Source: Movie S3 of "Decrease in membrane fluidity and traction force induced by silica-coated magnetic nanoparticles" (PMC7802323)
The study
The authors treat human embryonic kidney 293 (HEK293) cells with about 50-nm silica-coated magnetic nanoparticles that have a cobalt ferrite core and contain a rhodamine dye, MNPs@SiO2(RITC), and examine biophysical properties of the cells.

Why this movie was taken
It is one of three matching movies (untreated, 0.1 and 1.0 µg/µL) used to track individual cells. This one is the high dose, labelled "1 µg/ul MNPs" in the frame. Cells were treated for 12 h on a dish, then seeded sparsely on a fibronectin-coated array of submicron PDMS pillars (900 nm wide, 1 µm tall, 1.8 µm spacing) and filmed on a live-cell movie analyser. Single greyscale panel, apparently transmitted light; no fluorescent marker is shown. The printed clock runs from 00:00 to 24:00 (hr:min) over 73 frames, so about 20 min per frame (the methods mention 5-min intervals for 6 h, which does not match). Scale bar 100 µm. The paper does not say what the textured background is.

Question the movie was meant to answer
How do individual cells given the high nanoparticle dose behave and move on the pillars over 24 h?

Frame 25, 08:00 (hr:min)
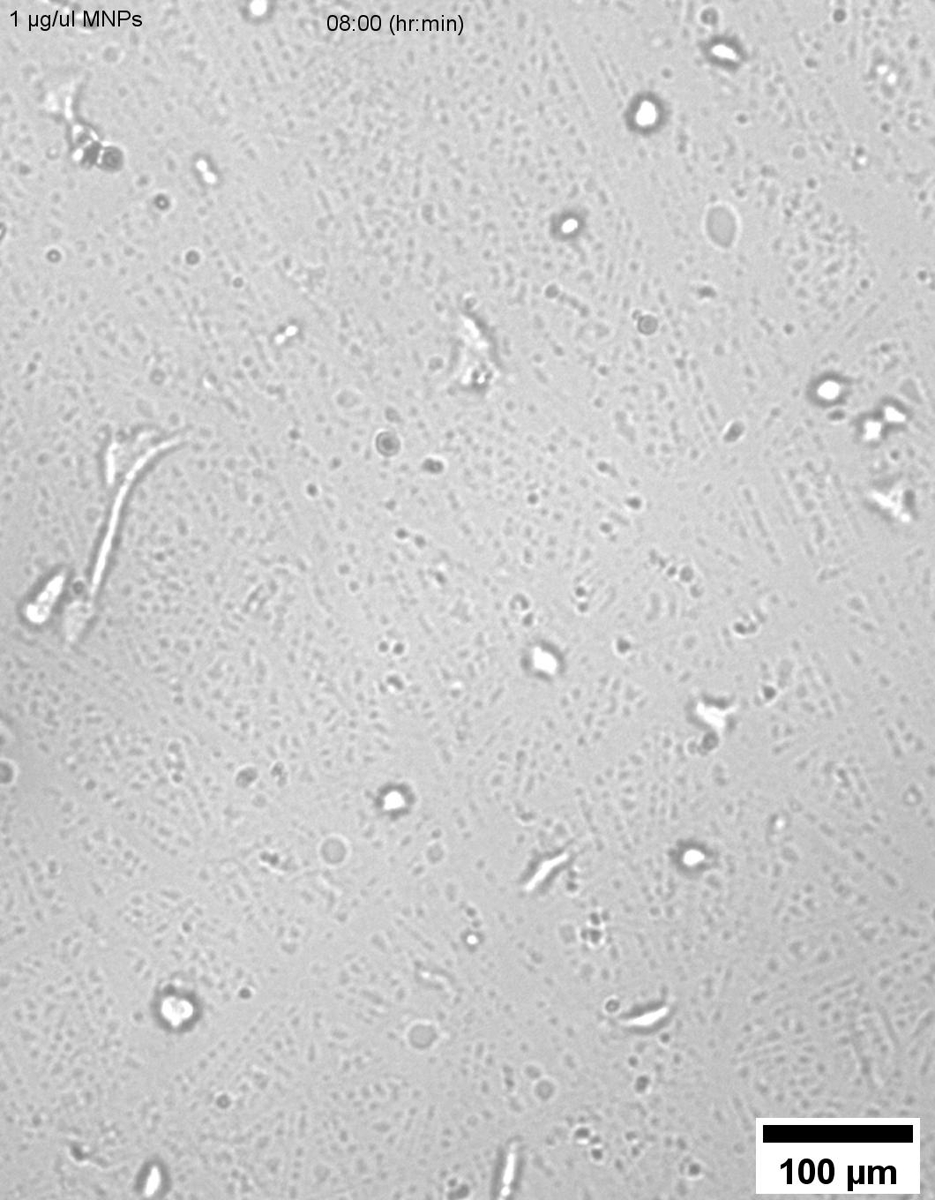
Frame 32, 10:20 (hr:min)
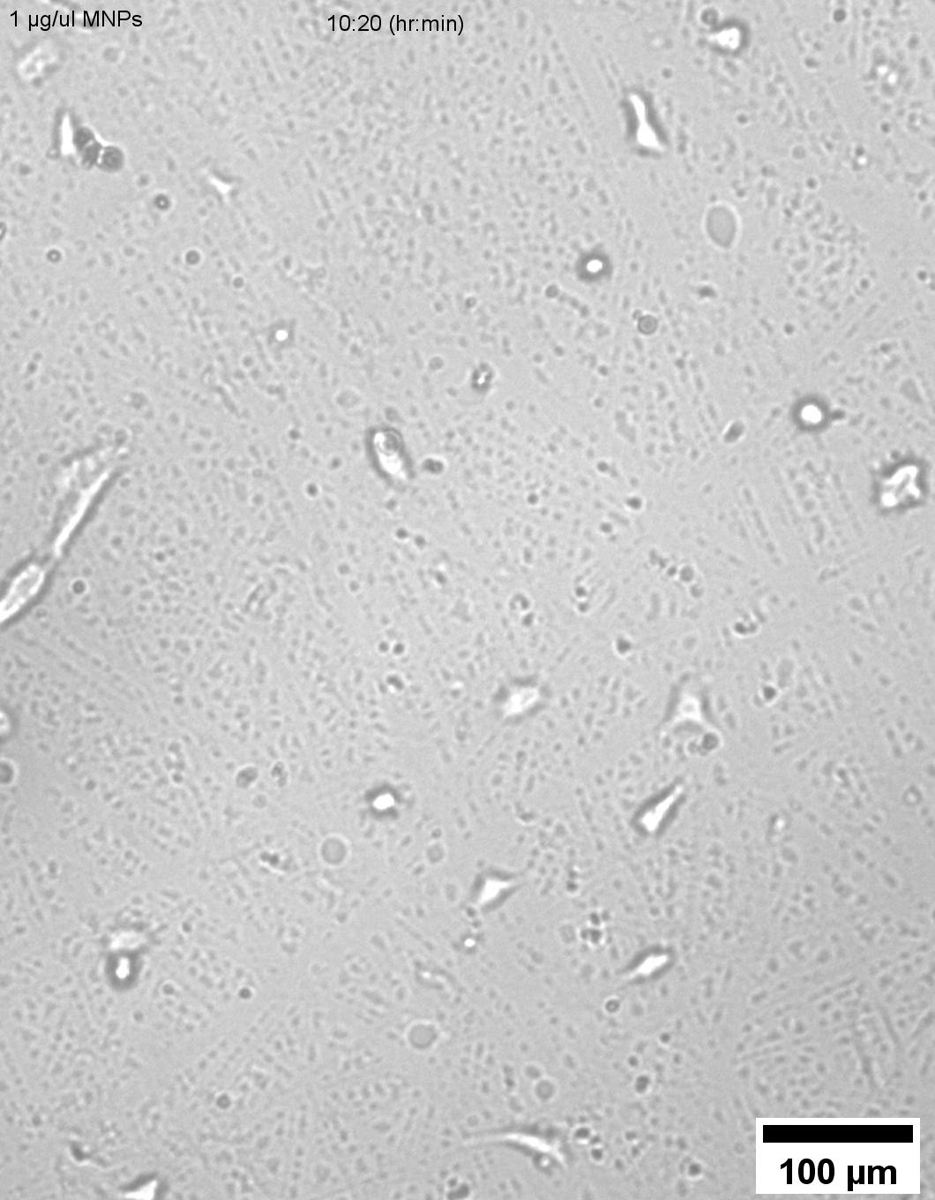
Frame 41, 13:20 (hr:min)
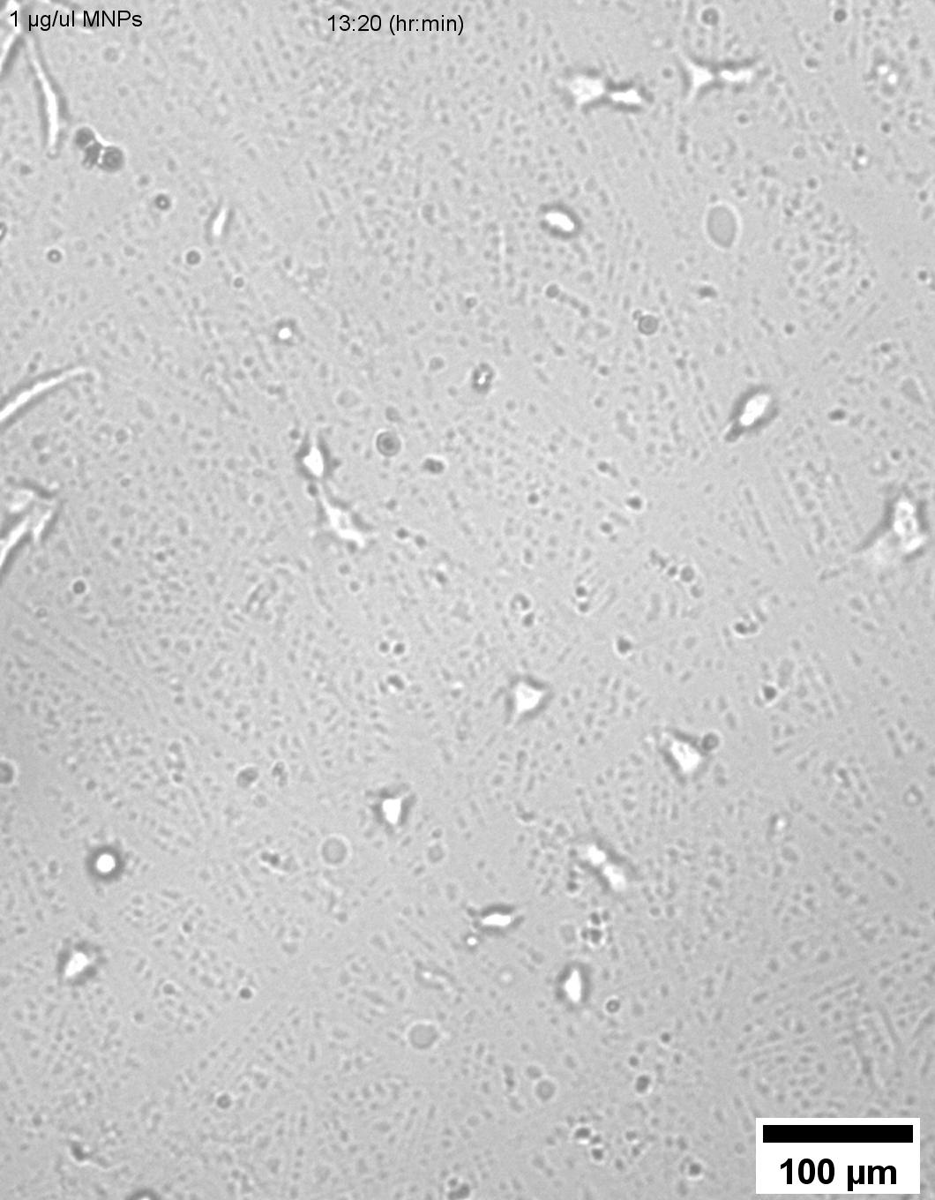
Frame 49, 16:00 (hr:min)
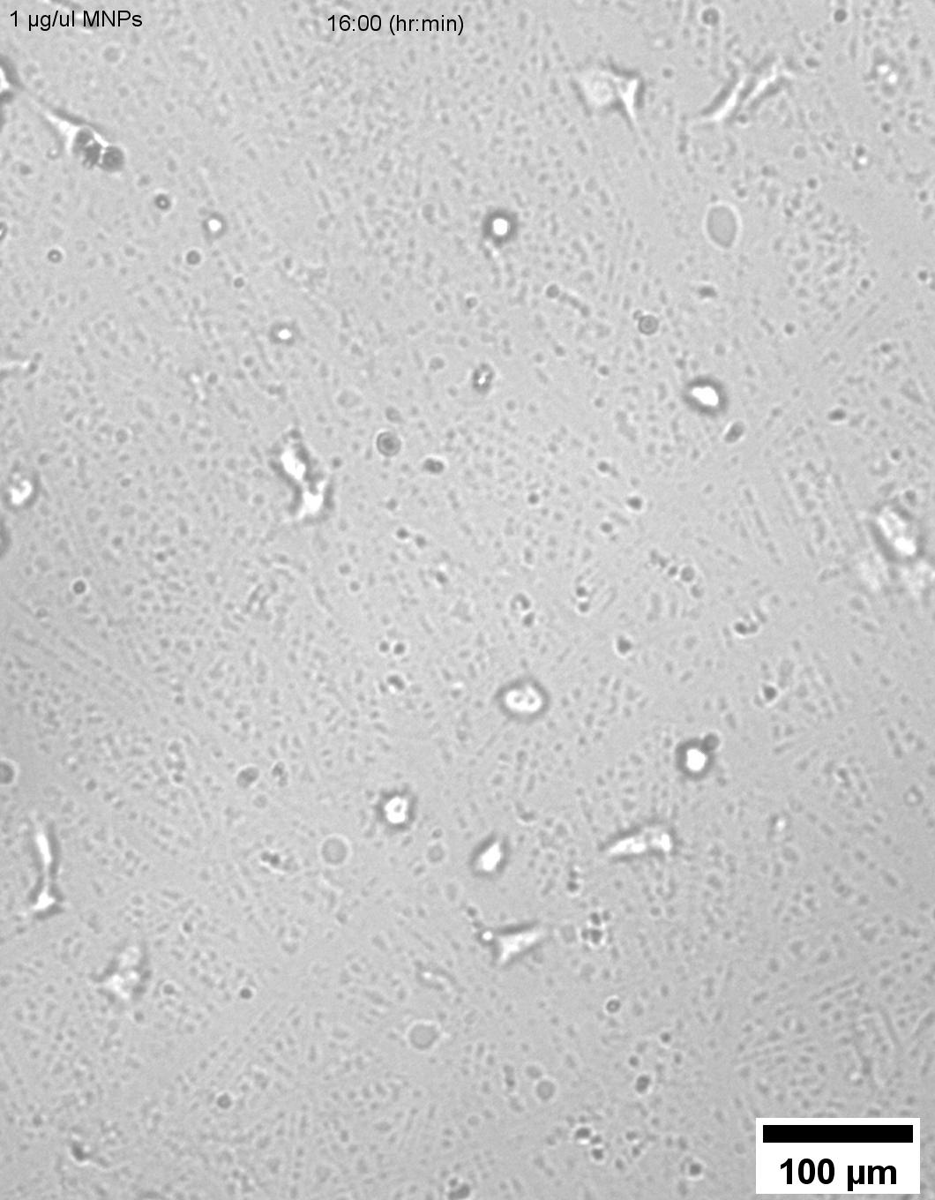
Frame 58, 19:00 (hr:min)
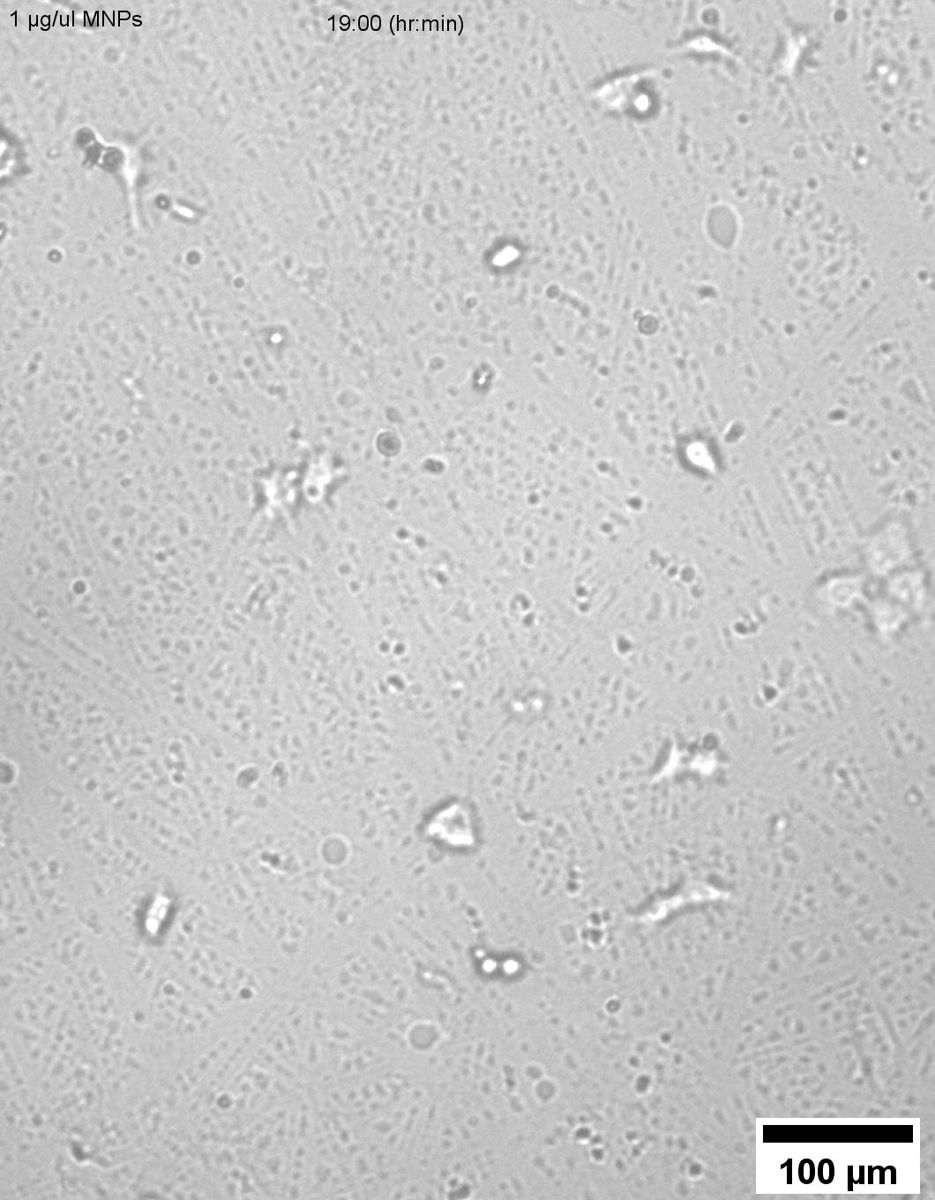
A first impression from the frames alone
Long-rounded cell briefly splits in two, becomes one cell again, travels as a unit for about 13 h and rounds again: possible failed cytokinesis and a second mitotic entry. Seen: this cell is round in the sampled frames from about 06:40 to 10:20, shows two bodies at 10:40, and has one elongated outline by 11:20. I can follow what appears to be the same single outline to 24:00. It never shows two pointed daughters and is fully round again at 24:00. Known: prolonged mitosis and weak substrate traction can each favour cytokinesis regression and a binucleate cell. Inference: this may be a complete sequence of delayed mitosis, failed separation and a new rounding. The notes record the pieces separately but do not link them as one cell history. Tightly joined daughters, a bleb at 10:40 or a tracking swap remain possible.

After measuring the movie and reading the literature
Dividing cell pinches in two, then looks single
One nanoparticle-treated kidney cell rounded up, pinched into two bodies, then moved as one outline for 13 hours and was round again at the end; it may have failed to finish dividing, but four of the five cells in the same movie that looked single just after splitting later showed two bodies.

The test that would settle this, counting nuclei or seeing a membrane between daughters, cannot be run: there is no label and the cell's interior is saturated. The count that can be made goes against failed division. Of five cells in this movie that looked single right after splitting, four later showed two bodies; the target is the fifth.

The sequence itself is real, in one cell. It is compact for hours but moving, sits as an immobile sphere from about 09:00 to 10:20, shows two equal-looking bodies at 10:40, becomes a rod by 11:20 and moves as one outline until 24:00, when it is again a smooth sphere. Drift or a duplicated frame does not explain it, and no second cell is seen leaving. The cell was not held in mitosis for four hours: the immobile stage lasts roughly 1.5 h.

The best argument for regression is size. The final sphere has the same ring radius and bright-core area as the mother (9.33 against 9.0-10.0 µm; 116 against 116 µm²), whereas two daughters should round into two smaller spheres. But whole-object area is 12% larger, mothers here vary from 8.0 to 10.67 µm, and the test was not validated on a known pair. Another cell shows apparent re-merging more plainly, with two nucleus-like spots, before it fades.

The best argument against is that one outline does not prove one cell. Cell 504,229 looks mostly single for over six hours, then shows two bodies. In the low-dose movie a pair looks merged for about eleven hours and then resolves into two cells without rounding. I put regression at 42% and attached daughters at 45%.

The second mitosis is not established. It rests on the final frame, the cell moved 19 µm in the 20 min before, and it had been near-round several times earlier.

Cause is untested. An untreated cell also splits and then keeps largely one outline for about ten hours, and Fig. 2 of the paper plots higher traction at this dose, against the weak-traction idea.

The paper uses the movies only for distance and speed (Fig. 3) and reports no division outcomes in the parts read. The phenomenon is known: Hek293 spheroid daughters fail to separate and give one round cell; similar-sized silica particles cause cytokinesis failure in liver cells; soft substrates do so in fibroblasts. At most this is one unlabelled example. The useful lesson is that daughter pairs can masquerade as one cell in such tracking movies.

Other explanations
1. Two daughters pressed together, about 45%. For: 4 of 5 cells in this movie that looked single after splitting later showed two bodies; cell 504,229 did so after over 6 h. The 0.1 µg/µL pair looked merged for about 11 h, then resolved with no rounding between. Against: the target ends as a single mother-sized sphere.
2. One daughter lost or out of focus, about 6%. Against: area rises from 738 to 837 µm² after the split, and no debris or departing cell is seen. The final size does not exclude it.
3. A bleb or transient shape change without mitosis, about 7%. Against: two balanced lobes following an immobile sphere.
Second mitotic entry at 24:00: not established, about 10%. It rests on one final frame; the cell moved 29 px in the preceding 20 min and had been near-round at frames 50, 52, 56 and 62. A 13 h interval would also be short for HEK293 (established knowledge).
Particle or weak-traction cause: untested, and not supported. An untreated cell shows a similar event, and Fig. 2d-f plots higher pillar displacement and traction at 1.0 µg/µL, although the title says traction decreases.

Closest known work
Nearest: PMC5438690 (opened): Hek293 in spheroids. An anaphase cell's two daughters are followed live, do not separate, and a single round cell results within about an hour; binucleate fraction 28%. The same spheroids allowed to spread overnight on glass divide normally. Same: cell line, poorly spread cells and sequence. Differs: no particles, has histone labelling. What is left as new here is only the setting (particle-loaded cell on pillars), one cell, unlabelled.
PMC10464468 (opened): 46-64 nm amorphous silica particles cause cytokinesis failure and multinucleation in L-02 cells and multinucleation in mice, via ROS, centralspindlin and microfilaments. Same: particle surface, size class and proposed outcome. Differs: no cobalt ferrite core, liver line, no pillars.
PMC4571092 (opened): about 23% of dermal fibroblasts fail cytokinesis on soft gels after furrow ingression, filmed live. Differs: cell type and substrate.
PMC4910772 (opened): live imaging of nanotube-induced binucleation, where long fibres obstruct the furrow.
PMC5127043 (abstract only): endocytosed 30 nm particles yield binucleate macrophages.
PMC7672867 (keyword passages only): same particles and cells, rigidity sensing; no division result found.

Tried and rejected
A strict two-core detector found no candidates even in known divisions, so its null was discarded. The relaxed detector recovered the split at frame 33 and divisions at 24, 37, 45, 50, 51 and 58, but with many false hits, so outcomes were read by eye. I give no failure rate per dose: the movies differ in contrast and events are few. Area after the split (1.3 times the round mother) cannot separate two attached daughters from one spreading cell. Shape comparison with sister pairs is weak: none of the four comparison pairs became as round as the target (0 of 4 with aspect ratio below 1.25), but two of those tracks were lost after four frames. Counting nuclei fails because the bright core is saturated; the single central spot seen in some frames points, weakly, against a binucleate cell. The 'prolonged mitosis' premise was rejected: the cell was compact but motile until about 09:00.

